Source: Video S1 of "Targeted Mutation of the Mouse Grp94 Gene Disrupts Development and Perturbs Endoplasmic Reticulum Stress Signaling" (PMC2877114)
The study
GRP94 is an abundant chaperone of the endoplasmic reticulum. The authors made mice with knockout and conditional alleles of Grp94 (exon 2 deleted), derived embryonic fibroblasts and embryonic stem cells (ESCs) from them, and used these to study development, chaperone levels, stress signalling and the ability of ESCs to differentiate.

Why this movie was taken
It is part of the test of differentiation potential, in which Grp94+/+ and Grp94−/− ESCs were differentiated through embryoid bodies, with or without retinoic acid. This movie shows the wild-type (Grp94+/+) culture only. It is a single panel that looks like transmitted light with an amber tint; no fluorescent marker is described for it, and the colour is not said to report anything. The frames carry no label, clock or scale bar. Frame interval, real duration, magnification, day of differentiation and whether retinoic acid was used for this culture are not given.

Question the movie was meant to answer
Do wild-type ESCs differentiated through embryoid bodies give cells with cardiomyocyte-like behaviour, and if so, where in the field?

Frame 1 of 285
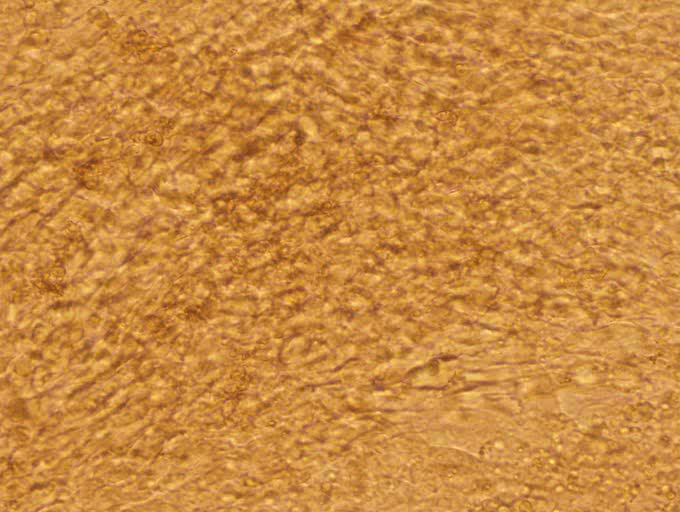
Wild-type embryonic stem cells, after aggregating into embryoid bodies, have given rise to a dense, probably multilayered tissue. Its cells pack closely through most of the field, line up in oblique streaks toward the lower left, and thin toward the lower right into a flatter area with stretched, fibre-like cells and small round refractile bodies, perhaps lipid droplets or dying cells. This is unlabelled transmitted light, so contrast comes from cell edges and thickness, and cell identity cannot be read from one image.

In embryoid bodies generally, some cells become mesoderm and then cardiomyocytes. Immature ones depolarise spontaneously; calcium enters through membrane channels, triggers further release from the sarcoplasmic reticulum and binds troponin, allowing myosin to pull on actin. Calcium removal relaxes the cell, and gap junctions let neighbours beat together, dragging attached non-muscle cells passively.

GRP94 folds selected secreted and membrane proteins in the ER, including integrins and insulin-like growth factors, so its loss could impair muscle differentiation. This culture, with GRP94 intact, sets the reference: do rhythmic contractions appear, and where?

The tissue is cohesive, but one still frame cannot show whether it is contracted, relaxed or quiescent, and alignment alone does not prove muscle. Repeated local shortening and recoil would.

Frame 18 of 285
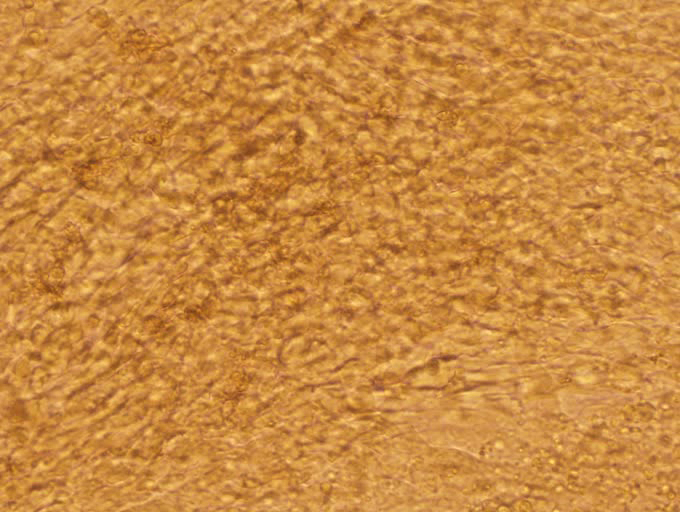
The tissue makes no contraction over this interval, but it is not perfectly still. Cells on the left settle outward very slowly, and cells on the right settle the opposite way, each by only about 0.1% of the field width and with the drift slowing by frame 18. Movement away from the middle on both sides cannot be a shift of the whole culture. It is probably the tail of recoil from a contraction that ended before the movie began, although slow spreading of the cells would look the same. Frames 2 to 7 repeat one image, so part of the early stillness is only apparent.

If cardiomyocytes are present, they are probably relaxed between beats, with calcium held low by uptake into the sarcoplasmic reticulum and export across the membrane. Because the frame interval is unknown, this quiet stretch says nothing about beat rate and does not rule out cardiac differentiation. What would show it is a larger movement that repeats in the same place and direction.

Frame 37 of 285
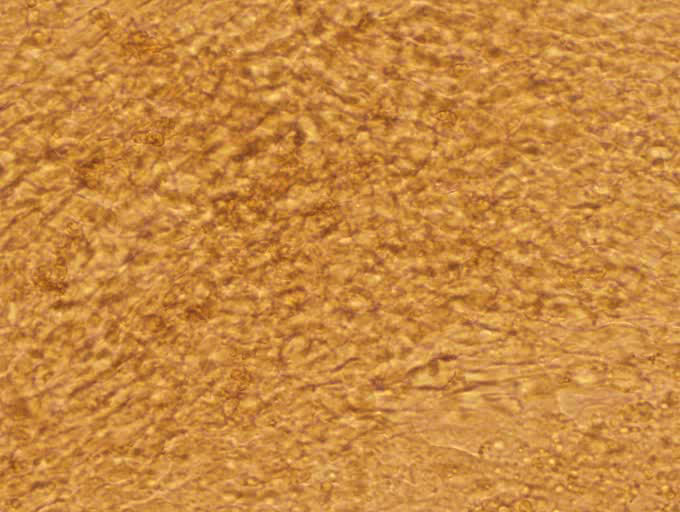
The tissue contracts and then relaxes once, and the whole field takes part. Movement begins at frame 29 in the upper-right dense tissue, where cells are pulled toward that edge and begin to bunch, while the tissue beside them is slightly stretched. By 31 cells on every side move inward, and at the peak, frame 33, they converge on the middle of the field and the texture is darker and coarser. Left-hand clumps travel about 3–5% of the field width. The thinner area is drawn in too, the flat pale-edged cell by about 2%. Recoil is fast, leaving roughly a tenth of the displacement on the left at 37.

Cells that first stretch and then shorten fit a contraction that starts at or beyond the upper-right edge and spreads across the field. That resembles a calcium-triggered twitch passed between gap-junction-coupled cardiomyocytes. Neither calcium nor voltage is visible, attached cells may be carried passively, another contractile cell type remains possible, and one cycle does not establish rhythm.

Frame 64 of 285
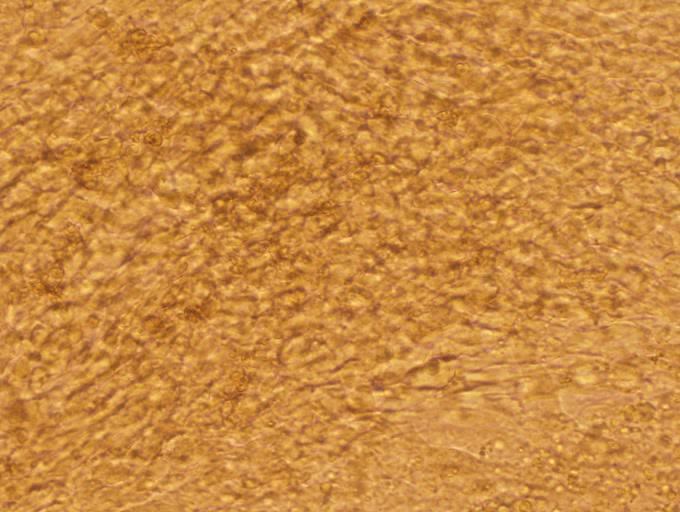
The tissue finishes relaxing and then rests, with no second contraction. The last part of the recoil is slow: about a tenth of the beat's displacement remains on the left at frame 37, a twentieth by 39, and about 2% by 45, and it fades to nothing near frame 60. Cells on the left and right, including those in the thinner area, creep outward in opposite directions, so this is the tissue lengthening again and not drift of the culture.

The return to the same arrangement means the tissue was deformed reversibly, with cells keeping their attachments and not migrating. The tail could be stretched cells and matrix returning against viscous drag, or the last calcium being cleared. In sheets of human stem-cell-derived cardiomyocytes relaxation also has a fast and a slow phase, the slow one possibly linked to calcium export by sodium–calcium exchange [PMC7511828]. The movie cannot separate these.

Rest now outlasts the contraction by a wide margin. This suits slow spontaneous beating, but an isolated contraction remains possible until the same cells move again in the same direction.

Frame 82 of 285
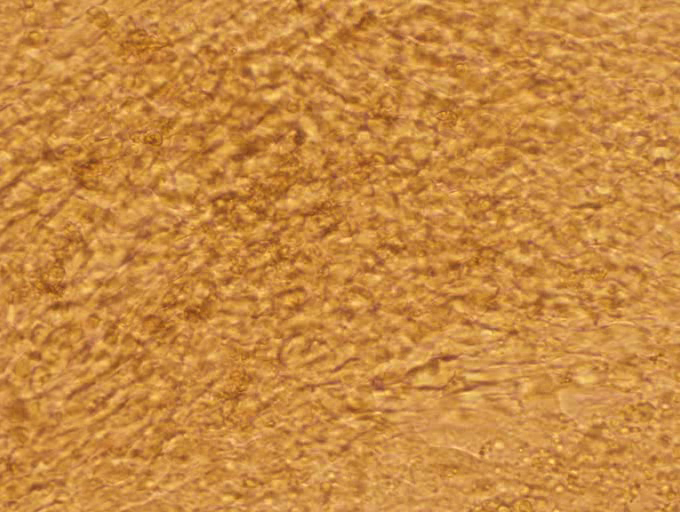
The tissue contracts a second time and relaxes, so the first twitch was not an isolated event. At frame 65 cells everywhere are being pulled toward the upper-right dense tissue, and that is where shortening is already strong. By 66 the whole field converges, with the peak at 68. Much of the displacement remains at 70, less than a tenth is left by 72–73, and about 2% remains at 82. The stretched cells and the flat cell in the thinner area are again drawn inward and released. The even brightening from 74 to 79 covers the whole field alike and is a change in lighting or exposure.

The second beat starts in the same place as the first, 36 frames later by first movement and 35 by peak. That points to a fixed initiating region at or beyond the upper-right edge, which fits spontaneous pacemaking, probably with calcium release driving each shortening. It strengthens the cardiomyocyte reading, but two beats give only one interval, so regularity is still untested, and movement alone cannot exclude another contractile cell type.

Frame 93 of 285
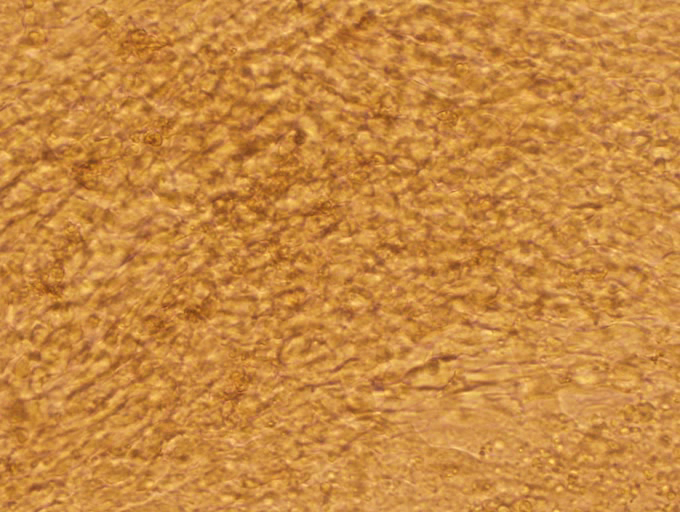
The tissue rests throughout this interval, and the last of the recoil fades. The remaining displacement falls from about 2% of a beat at frame 82 to nothing that can be measured by 93, with left-hand and right-hand cells creeping outward in opposite directions. The slight sharpening of texture comes from the image and not from a weak twitch.

The cells therefore return to the same arrangement as before the second beat, but the last trace of recoil takes many frames. Slow viscous return of stretched cells and matrix would do this, as would a little lingering calcium. If these are cardiomyocytes, calcium is otherwise probably low and the pacemaking cells are drifting back toward threshold, though neither can be seen.

This pause does not yet test the rhythm. If the first interval of about 35 frames is repeated, the third contraction should begin near frame 100. A beat then, starting again in the upper-right tissue, would support regular pacemaking, while a clear miss would point to irregular firing.

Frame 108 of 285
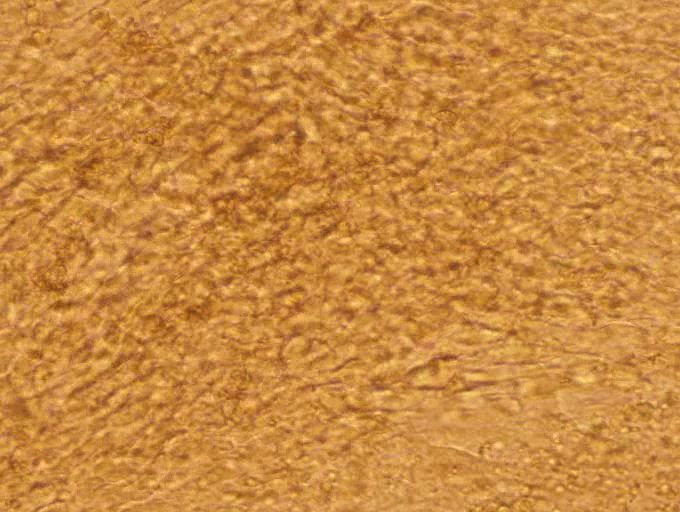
The tissue contracts a third time, when expected. The cells hold still through frame 99. At 100 almost all of them are being pulled toward a point in the upper-right dense tissue, where shortening is already strong while the far left is barely compressed. By 101 the whole field converges on its middle, and the peak is at 103. Just over half to nearly nine tenths of the displacement remains at 105, most in the upper-left cells, and less than a tenth is left at 108. The thinner area moves inward and back with the rest.

The point of convergence shifts from the upper right to the middle within a few frames, as a wave of shortening crossing the tissue would make it do. The cells on the left are at first towed and then shorten themselves. Gap-junction coupling would carry such a wave, although in human cardiomyocyte sheets the order of contraction need not follow the order of excitation [PMC7511828].

Onsets are now 36 and 35 frames apart, which supports regular pacemaking. Repeated, coordinated twitches make cardiomyocyte-like cells the most likely source, but without markers their identity remains inferred.

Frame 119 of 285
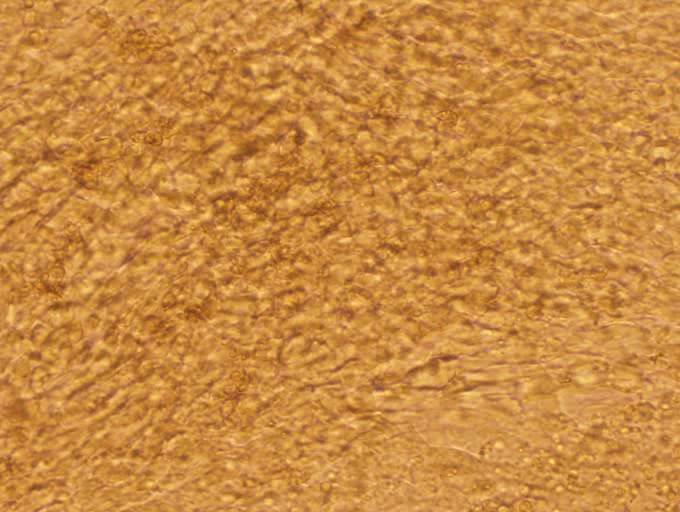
The tissue settles after its third beat, and no new contraction begins. About 8% of the beat's displacement is left at frame 108 and about 1% at 119. Left-hand cells, including the lower clump near the edge, creep outward, while cells on the right and in the thinner area creep outward the other way. The movement is small, but its opposite direction on the two sides makes it a real lengthening of the tissue. It repeats the slow tail seen after the first two beats. The sharper texture during rest is an image effect.

The tail is probably viscous return of stretched cells and matrix once most cross-bridges have let go, although slow calcium clearance could add to it. If these are cardiomyocytes, calcium is probably mostly back in the sarcoplasmic reticulum or outside the cell, and pacemaking cells are depolarising toward threshold, neither of which is visible. The pause is still shorter than earlier rests, so it does not test the rhythm. At the earlier spacing, a fourth contraction should begin near frame 135.

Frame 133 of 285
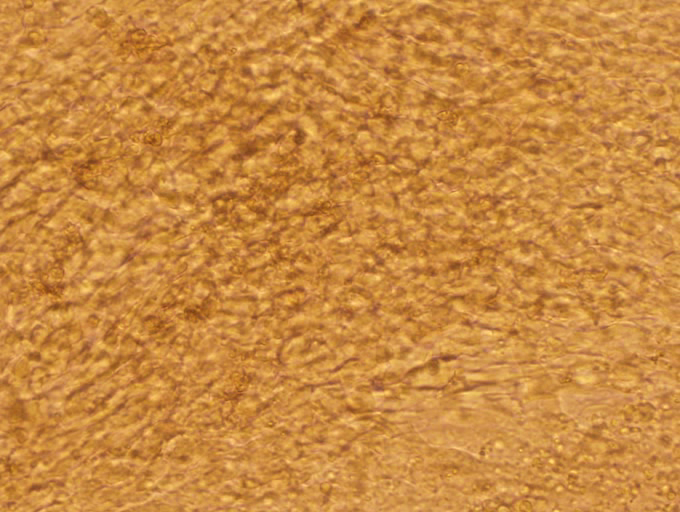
The tissue stays at rest, and the fourth contraction has not begun by frame 133. The cells on both sides creep through the last 1% or so of their outward return, far too little to change the arrangement, and nothing is being drawn inward. At the earlier spacing the next onset is due near frame 135, so this is not a missed beat.

The stable arrangement suggests that attachments between cells hold the relaxed tissue at nearly the same length after each beat, with no lasting shortening carried over. The upper-right dense tissue, where earlier beats first showed, is as quiet as the rest, so no contraction has been started there. If these are cardiomyocytes, the contractile cells are probably at low calcium while pacemaking cells approach threshold; neither is visible. An onset close to 135 would add a third similar interval, whereas continued stillness well beyond it would show that the rhythm varies more than the first two intervals suggest.

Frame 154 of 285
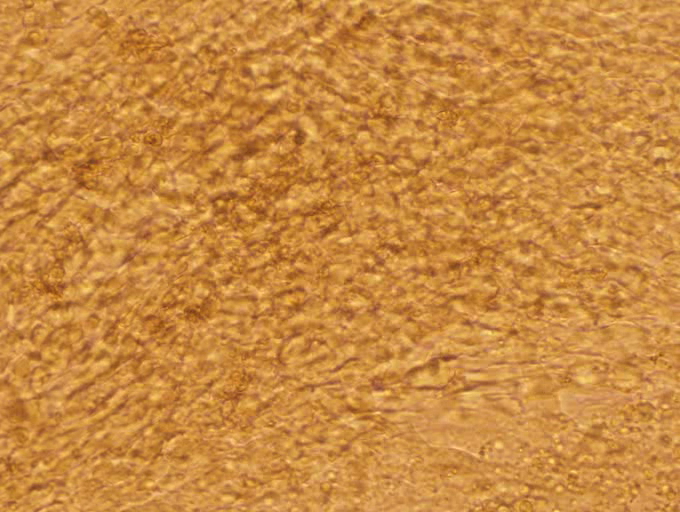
The tissue contracts a fourth time and relaxes, starting at frame 135. At that frame shortening already extends from the upper-right dense tissue leftward along the upper part of the field, while the lowest part of the thinner area is not yet compressed. By 136 cells on every side move inward, and the peak is at 138–139. The outermost cells travel furthest and those near the middle hardly move, so shortening is spread through the tissue, roughly 5–10% in length over much of it. The fibre-like cells beside the flat cell shorten by a similar amount along their length, and the corner with round bodies least.

At 140 the upper-left cells keep about three quarters of their displacement and the right-hand cells about half, so the side reached last also relaxes last, as a travelling contraction would predict. About 7% remains at 143 and 1% at 154. The even brightening from 144 to 150 is a lighting change.

The three intervals are now 36, 35 and 35 frames, so one pacing source probably starts every beat. No marker confirms cell identity.

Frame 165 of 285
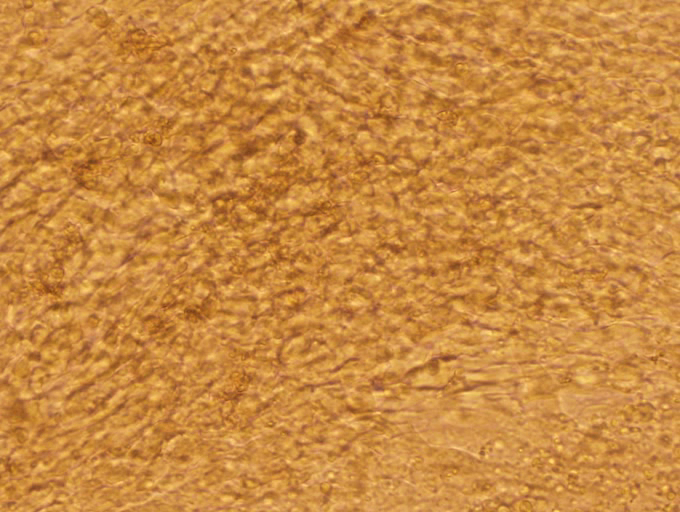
The tissue rests after its fourth beat. The cells on both sides and in the thinner area complete the last 1% or so of their outward creep between frames 154 and 165 and otherwise keep their spacing. Fine texture sharpens slightly without any matching movement, so it is not a weak contraction. Nothing is yet pulled toward the upper-right tissue where beats begin.

The attachments between cells have again returned the tissue to its resting length, with no visible shortening left over from four beats. A sheet that had torn or crept under repeated load would not come back to the same arrangement. If these are cardiomyocytes, calcium is probably low and pacemaking cells are depolarising toward threshold, though neither is visible.

This pause is no longer than earlier rests, so it does not test the rhythm. At the established spacing, a fifth contraction should begin near frame 170.

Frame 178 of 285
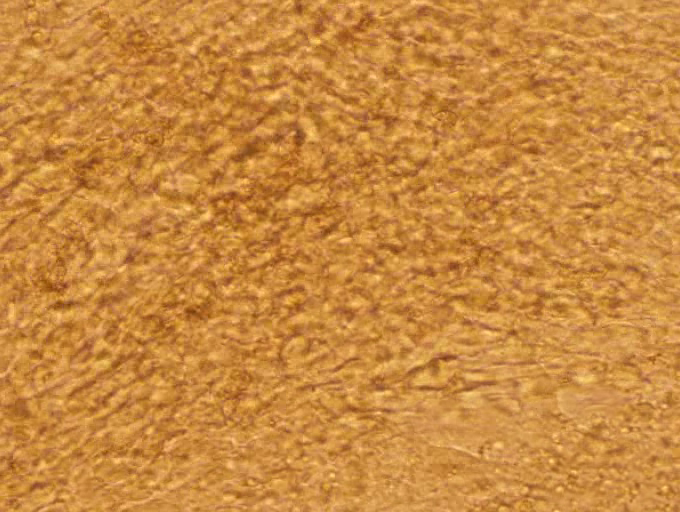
The tissue contracts a fifth time, again on schedule, and is nearly relaxed by frame 178. The cells hold still through 169. At 170–171 most of them are displaced toward the upper-right dense tissue, which is already strongly shortened, and the left-hand clumps have gone about a third of their way. The whole field converges by 172 and the peak is at 174. Half to four fifths of the displacement remains at 176, most on the left, and about 7% at 178. The thinner area is drawn inward and released too.

The early movement of the left-hand clumps is therefore mostly towing. Cells that shorten first, near the upper-right edge, pull on relaxed tissue before that tissue contracts in its turn. The last small return could still reflect lingering calcium or viscous drag.

The interval is 35 frames by first movement, as expected of one stable pacing source, probably electrically coupled to the contractile cells. A sixth onset is due around frames 205–206.

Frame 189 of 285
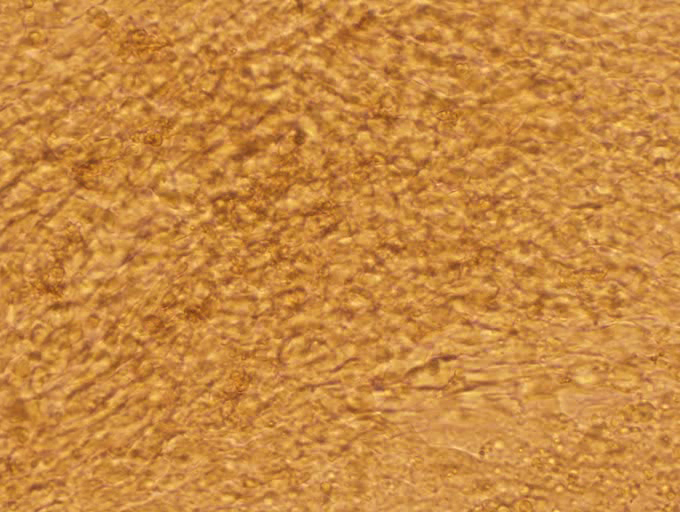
The tissue completes its fifth relaxation and then rests. About 7% of the beat's displacement remains at frame 178, 3% at 182 and 1% at 189. The lower clump near the left edge slips outward and down, and cells on the right and in the thinner area slip outward the other way, so the whole tissue is lengthening and not only that clump.

Most of the length is recovered quickly and a small remainder slowly, as after every earlier beat. Viscous drag from attached cells and matrix could explain that tail, as could a few cross-bridges persisting while calcium is cleared; the movie cannot separate these. The changes in fine texture near frame 182 are image effects and not evidence of a further contraction.

If these are cardiomyocytes, they are probably at low calcium again while pacemaking cells depolarise. The rest is too short to test the rhythm, and the sixth onset is still expected around frames 205–206.

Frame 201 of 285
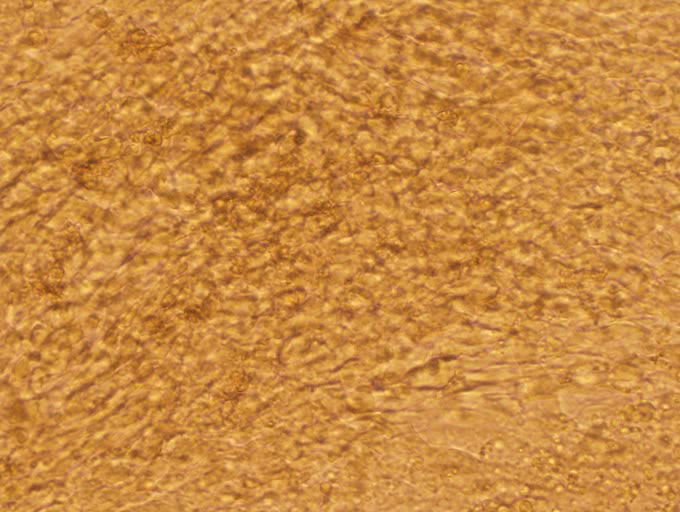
The tissue stays at rest, with no sixth contraction by frame 201. The cells finish the last 1% or so of their outward creep and otherwise keep the same positions and spacing from frame 189, on the left, on the right and in the thinner area alike. A slight softening of fine texture comes without matching movement, so it is not a sign of early shortening.

The recoil tail has therefore faded out, and cell attachments hold the tissue at its resting length. The pull toward the upper-right dense tissue, which has opened each beat, has not appeared, so the contraction has probably not been started there. If these are cardiomyocytes, their calcium is probably still low while pacemaking cells near threshold, though neither is visible.

The next onset is expected around frames 205–206, so this stillness fits the established rhythm without yet adding another interval.

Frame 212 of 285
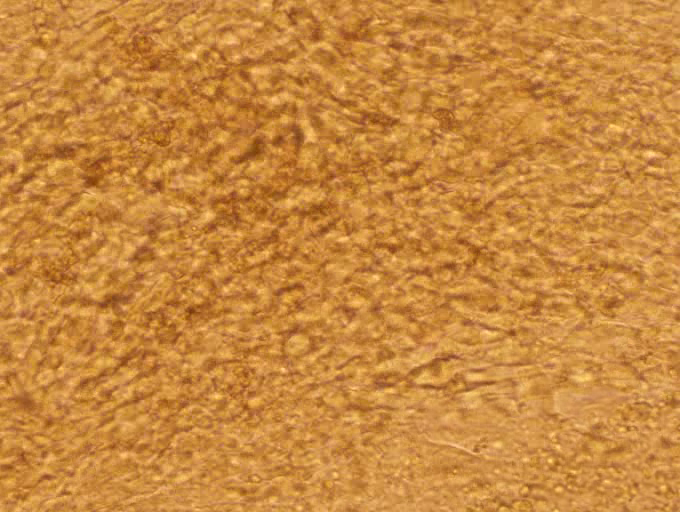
The tissue contracts a sixth time, on schedule, and is still relaxing at frame 212. The first sign is at 206, a faint pull confined to the cells nearest the upper-right edge while the rest of the tissue is still. By 207 cells on every side move inward and the texture darkens. The peak is at 209, about nine tenths of the displacement remains at 210, and at 212 about half remains in the left-hand clumps but a quarter or less in the thinner area and near the middle.

Because this onset is caught so early, it shows most clearly that shortening starts at or beyond the upper-right edge and reaches the left last. The left also recoils last. Both fit excitation spreading from one pacing source and ending in the same order, although calcium and voltage are unseen. The thinner area moves inward from its own side, so opposite sides converge.

The interval is 36 frames by first movement and 35 by peak, like the others, so the source recovers to threshold at a steady rate. A seventh onset is due around frames 241–242.

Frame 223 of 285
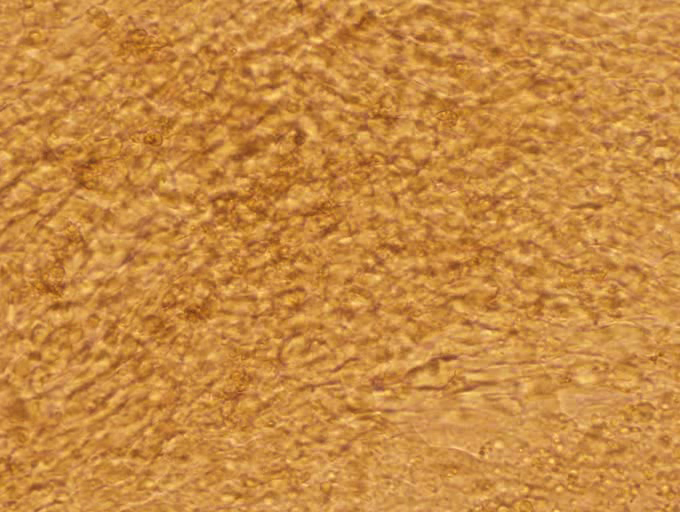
The tissue finishes relaxing from its sixth beat and then rests. The left-hand clumps slip outward mostly between frames 212 and 214, when about a tenth of the displacement is left, and about 4% remains at 217 and 1% at 223. Cells on the opposite side of the dense region and in the thinner area move outward the other way over the same frames. The even brightening from 215 to 220 is a lighting change.

The same quick recoil with a slow tail has followed every beat, so it probably reflects repeatable tissue mechanics, with falling cross-bridge force and then viscous drag, although slow calcium clearance could add to the tail.

Outward movement on both sides at once shows that the whole tissue shortens and lengthens about a point near its middle, and it rules out drift of the culture. The still point is only where the pulls balance, and need not be where the force is made. If these are cardiomyocytes, calcium is probably low again while pacemaking cells depolarise, both unseen. The seventh onset is expected around frames 241–242.

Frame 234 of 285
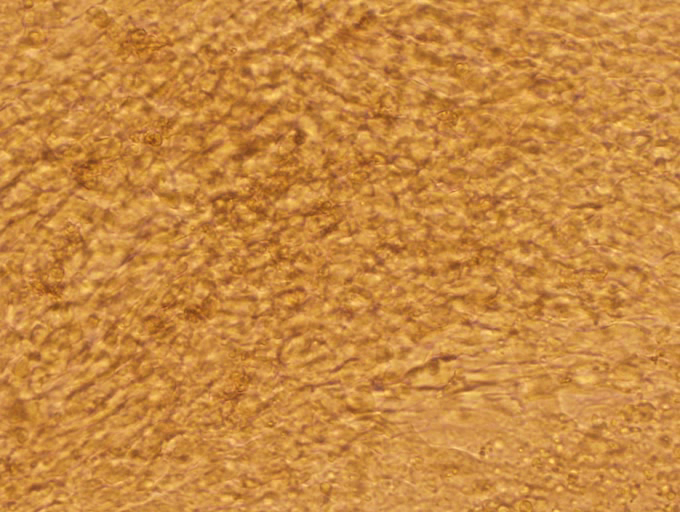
The tissue rests throughout this interval, with no seventh contraction by frame 234. The last 1% or so of outward creep fades, and the cells otherwise keep their positions and spacing from frame 223 on the left, on the opposite side of the dense region and in the thinner area. No side is being drawn inward, and no pull has appeared at the upper-right edge. Fine texture varies without matching movement and is not evidence of a weak beat.

Attachments between cells again hold the tissue at its resting length, with no progressive shortening visible after six beats. If these are cardiomyocytes, resting calcium is probably low enough to keep most cross-bridges detached while pacemaking cells depolarise, though neither is visible.

This stillness is expected before the onset due around frames 241–242, so it shows no extra early beat but does not yet test the next interval.

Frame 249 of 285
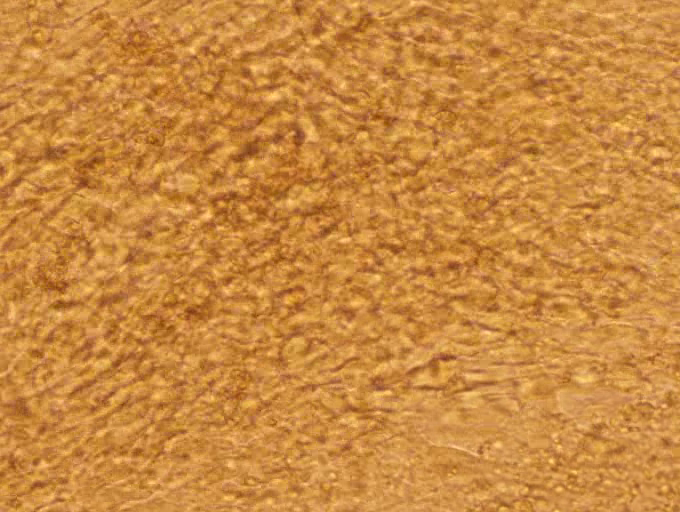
The tissue contracts a seventh time, on schedule, and is nearly relaxed by frame 249. At 241 only the cells nearest the upper-right edge are faintly pulled toward it. By 242 cells on every side move inward, the peak is at 244 with darker texture, and about nine tenths of the displacement remains at 246. At 247 the left-hand clumps keep about half of it and the cells near the middle much less, and about a tenth is left at 249.

The stretched cells and the flat cell in the thinner area are clearly drawn toward the dense region, by about 1.5–2% of the field width, and released. The fibre-like cells also shorten along their length, so they may contract themselves or be carried by contractile cells above or below them.

The interval is 35 frames. Seven onsets average about 35 frames apart and each starts in the same place, so the pacing source, probably among coupled cardiomyocyte-like cells at or beyond the upper-right edge, resets very steadily. Calcium rise and removal would explain each shortening and recoil, but neither is visible. An eighth onset is due around frames 276–277.

